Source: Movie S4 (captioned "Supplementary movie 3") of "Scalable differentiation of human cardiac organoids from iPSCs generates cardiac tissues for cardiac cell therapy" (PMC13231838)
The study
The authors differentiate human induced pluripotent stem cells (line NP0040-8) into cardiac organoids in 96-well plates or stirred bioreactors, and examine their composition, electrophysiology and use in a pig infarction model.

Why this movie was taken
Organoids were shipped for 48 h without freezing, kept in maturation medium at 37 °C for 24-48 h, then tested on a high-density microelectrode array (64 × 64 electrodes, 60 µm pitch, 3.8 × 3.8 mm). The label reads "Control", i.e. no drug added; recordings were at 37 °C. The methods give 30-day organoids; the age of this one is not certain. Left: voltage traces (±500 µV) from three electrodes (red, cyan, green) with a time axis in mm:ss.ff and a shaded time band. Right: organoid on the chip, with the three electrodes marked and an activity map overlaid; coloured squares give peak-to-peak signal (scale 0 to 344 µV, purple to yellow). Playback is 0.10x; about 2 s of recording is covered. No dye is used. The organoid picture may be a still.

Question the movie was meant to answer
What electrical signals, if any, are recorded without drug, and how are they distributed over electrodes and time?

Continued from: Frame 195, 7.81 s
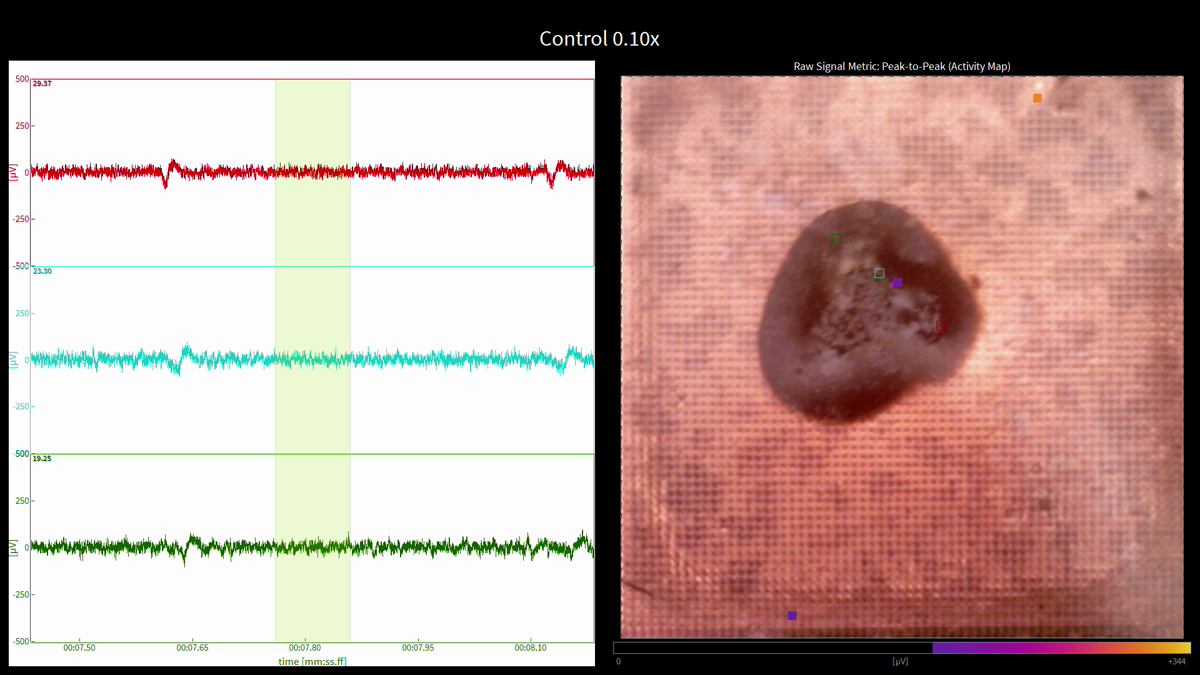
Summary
Cardiomyocytes in this organoid fire spontaneously and in order. Pacemaker-like cells probably reach threshold, sodium and calcium entry depolarises the membrane, and gap junctions pass the excitation on; the electrodes record only the resulting field. The traces show six beats, with red's troughs near 5.55, 6.07, 6.58, 7.10, 7.61 and 8.13 s. The interval stays at about 0.515 s, or roughly 117 per minute. In all six beats red leads, cyan follows after 12-14 ms, and green fires 24-26 ms after red across 0.9 mm.

The map covers four beats, from 6.07 to 7.61 s. Each lights 25-35 electrodes around red. The far lobe shows two to four, except for a dozen at 6.07 s, perhaps boosted by interference; one electrode there recurs in all four. In every beat, electrodes farther along the line from red to green clear later, by about 23-32 ms per mm. Between beats the tissue is electrically quiet, with no extra beats. Plateau, repolarisation and pacemaker drift are not resolved.

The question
The movie answers it partly. Without drug, the organoid gives regular biphasic deflections of about 130-180 µV peak to peak at the three marked sites, every 0.515 s and in a constant order. The traces at 5.86, 6.42, 6.86, 7.51 and 7.81 s show this clearly. Strong signals concentrate around red, as the maps near 6.03, 6.55, 7.07 and 7.66 s show.

The full distribution is less clear. The map hides signals below about 190 µV, and its 0.1 s window blurs timing. Scattered squares, many off the tissue, come from unstable electrodes and chip-wide bursts every 0.4 s. The origin, the repolarisation phase and the effect of shipping cannot be judged without further data. Even averaging 19 beats at three other electrodes, in the companion movie of apparently the same recording, shows no repolarisation wave above about 2 µV. The organoid picture is a still, so contraction cannot be judged either.

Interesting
1. Conduction looks slow, at an apparent 3-4 cm/s. Another iPSC-derived cardiac organoid gave similar values (PMC11838751), whereas adult human ventricle reaches about 46-60 cm/s (PMC5705709, PMC7016801). The delay builds up evenly from red through cyan to green, which argues against a single barrier between the lobes. Sparse coupling, low sodium current or a winding route could explain it. The lag is certain; its cause and the true speed are not. Activation maps from all electrodes, optical mapping, connexin-43 staining and a gap-junction blocker would test this.

2. One lobe repeatedly dominates the strong signals, although the organoid covers several hundred electrodes. It may be richer in cardiomyocytes, or simply touch the chip more closely. The pattern is certain; its meaning is open. Turning the organoid over and re-recording, then staining sections for troponin, would separate these.

3. The beat is fast and steady, with a preserved firing order. This suggests one dominant pacemaker, perhaps nodal-like cells near red. I am fairly confident of a single driver over these six beats, but not of its identity or location. The companion movie keeps the interval within 0.515-0.517 s for 18 beats; then one beat near 9.65 s comes about 27 ms early with more far-lobe electrodes lit, and the next has a different waveform. The origin or route may therefore shift at times, although interference also falls in that map. Longer recordings, ivabradine, HCN4 staining and local ablation would test it.

